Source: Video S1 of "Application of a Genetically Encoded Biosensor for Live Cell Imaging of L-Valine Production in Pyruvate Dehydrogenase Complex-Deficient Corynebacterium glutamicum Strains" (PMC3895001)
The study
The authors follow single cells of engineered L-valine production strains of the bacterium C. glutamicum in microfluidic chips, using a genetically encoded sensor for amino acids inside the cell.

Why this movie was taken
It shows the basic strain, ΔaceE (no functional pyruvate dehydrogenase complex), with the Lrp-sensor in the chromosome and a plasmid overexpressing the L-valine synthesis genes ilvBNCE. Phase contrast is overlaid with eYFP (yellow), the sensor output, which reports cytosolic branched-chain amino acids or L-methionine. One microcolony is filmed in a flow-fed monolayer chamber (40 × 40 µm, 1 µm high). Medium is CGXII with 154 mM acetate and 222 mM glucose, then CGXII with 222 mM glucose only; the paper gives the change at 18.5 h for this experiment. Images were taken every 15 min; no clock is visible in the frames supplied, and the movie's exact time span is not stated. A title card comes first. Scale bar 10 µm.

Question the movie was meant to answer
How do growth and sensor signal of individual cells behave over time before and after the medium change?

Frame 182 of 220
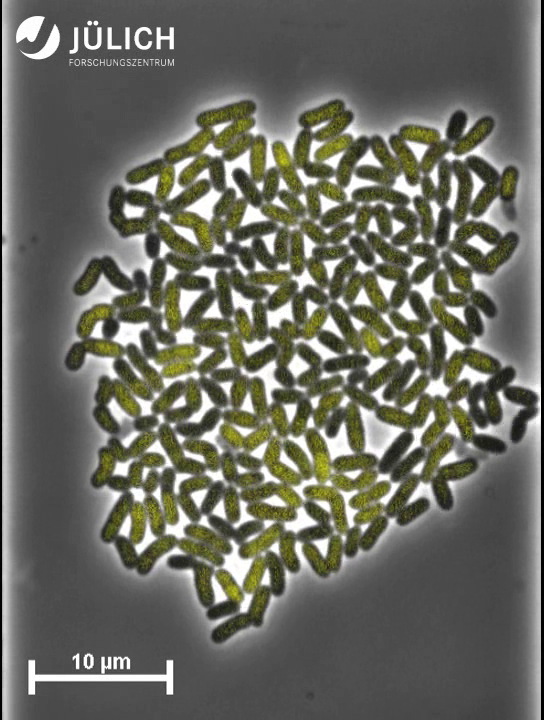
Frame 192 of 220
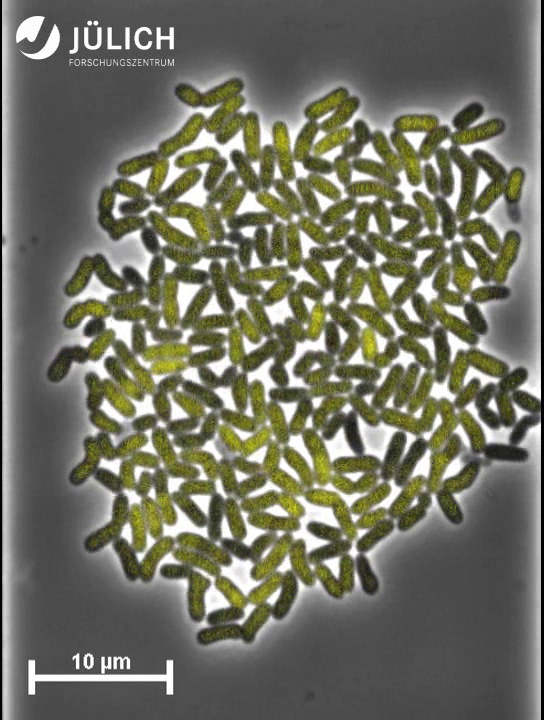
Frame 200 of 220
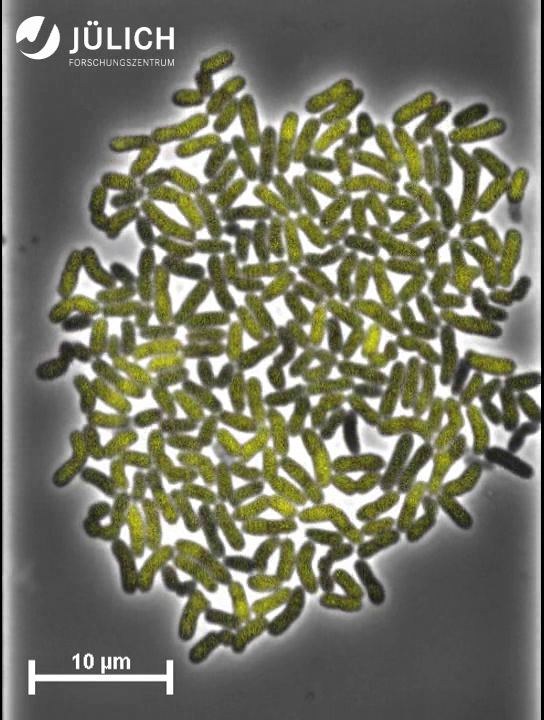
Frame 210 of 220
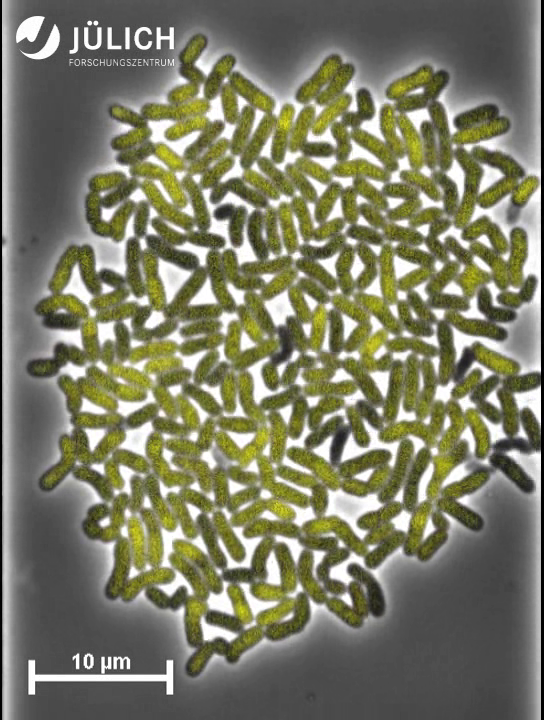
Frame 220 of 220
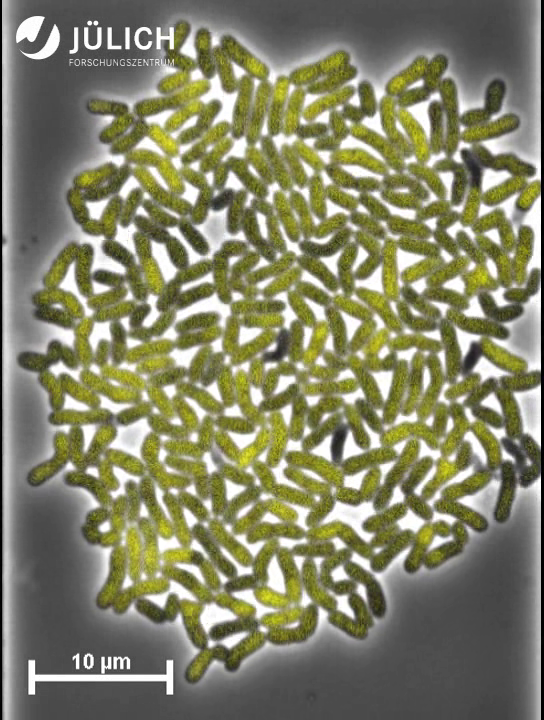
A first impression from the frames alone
Dense cells lose eYFP without becoming pale, then persist as dark bodies. Seen: at least four formerly labelled cells lose nearly all signal. They stay phase-dark, and the first keeps much the same size and place until the end, about 8 h at an assumed 15 min per frame. Pale lysed cells elsewhere look quite different. Known: eYFP is usually stable and also pH-sensitive, and dilution needs growth, which these cells do not visibly show. Inference: there may be a second kind of cell failure, through small membrane lesions, collapse of internal pH or abrupt proteolysis. Spontaneous induction of the CGP3 prophage, known in ATCC 13032, is another possible trigger. Scored as sensor readout, such cells would be wrongly classed as low producers.

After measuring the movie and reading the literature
Glowing bacteria go dark without bursting
In one colony of valine-making bacteria, four of four followed cells or cell halves lost their yellow glow, three within two pictures and one over about eight, yet stayed visible as dark bodies, most likely because their membrane began to leak, as the authors already reported for a related strain.

What cannot be tested comes first: this movie has no dye for membrane integrity, no second fluorescent protein and no raw yellow channel. The cause below is inferred.

The observation is real. Four of four named cells, all in one colony, had lit up with the sensor protein and then lost it while remaining visible as dark bodies. Three are abrupt: two whole cells fall from above 60 to below 8 within two images, and the upper half of one long cell falls from 64 to zero while its lower half stays at 84-96. The fourth, in the crowded centre, fades over about eight images and is tracked less securely. The colony brightens throughout, and sharp bright neighbours rule out focus for the first three.

Some measurements go against the first reader, or against me. The bodies do not all keep their size: two of four thin by about a quarter, while bright comparison cells barely change. But the central cell does not thin, and the half-cell cannot be measured. The dark bodies also pale somewhat. The stated 8 h holds only if an image is 30 min, which I infer from Figure 2C.

Two of four other movies show it: two cells in Video S3, apparently the paper's own examples, and one in Video S5. Video S2 gave no clear case, nor did an overview of S4.

A leaking membrane is the best explanation, at about 80% for the three abrupt cases and 65% for the slow one. It fits the speed, the lack of recovery, the thinning of two bodies and a loss confined to one half, if a closed septum lies there; I did not see the septum. Internal pH collapse is not excluded, and protein breakdown remains possible for the slow cell. Whether the CGP3 prophage is a trigger cannot be told.

This is in the source paper. Figure 4B, from the triple mutant, shows one cell turning dark, one turning pale and a 'leaky' one fading, 'potentially caused by a permeabilized cell membrane'. The text calls these producing cells that later lyse, and reports that over 95% of sorted non-fluorescent cells did not grow and took up propidium iodide, data not shown. Related findings exist for E. coli leaking GFP and for C. glutamicum with one dead pole under antibiotics.

What is left is small: the same event in the parent strain, one half-cell case, and thinning in two cells. The warning about scoring dead cells as poor producers is sound, but the authors already tie low signal to dead or inactive cells.

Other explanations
PH collapse quenching eYFP that stays inside: about 8%. For: fast, can be confined to one compartment, and C's lack of thinning fits. Against: does not itself explain thinning of A and B. Needs a pH-insensitive protein; not testable here.
Rapid proteolysis: about 4% for A, B, D, more for slow C (about 15%). Against: near-complete loss within two images in 3 of 4. Not testable here.
Dilution by growth: rejected for A and B, which thin and do not divide; D's upper half loses all in two images.
CGP3 prophage induction: a possible upstream trigger, not an alternative to leakage. Cannot tell; no reporter in this movie.
Focus, exchange or display scaling: about 2% for A, B, D; about 10% for C, which touches several cells.
Plasmid loss or end of production: about 1%; existing protein would not vanish in two images.

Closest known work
PMC3895001 (source, opened): nearest. Same appearance and same explanation, in aceE pqo pgi; what differs is the parent strain aceE.
PMC5007472 (opened): C. glutamicum under antibiotics on a chip; dead PI+ cells, ghosts that lose dyes, and segmented cells with a dead pole and an intact pole. Same: half-cell death. Differs: antibiotics and dyes.
PMC3869158 (opened): E. coli lacking mechanosensitive channels; some lose GFP and stay phase-dark, others burst. Differs: organism, hypo-osmotic shock, seconds.
PMC3911129 (CGP3 induction): not in the open collection, not read.
Left as new: one half-cell loss and thinning of two cells during production without antibiotics.

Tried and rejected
Automatic watershed tracking merged the packed colony twice; its numbers are unused. Hand-keyed positions with a local yellow index replaced it. Focus and exchange rejected for A, B, D, not fully for C. Growth dilution rejected for A and B. Left-edge dark cells rejected because they re-brighten. Dark rods in Video S2 rejected as repeats, no earlier signal seen. Not run, for lack of calls: a whole-colony count of such events, an intensity profile along D, and the same index on a pale lysed cell. One literature search on dying bacteria gave unrelated work.

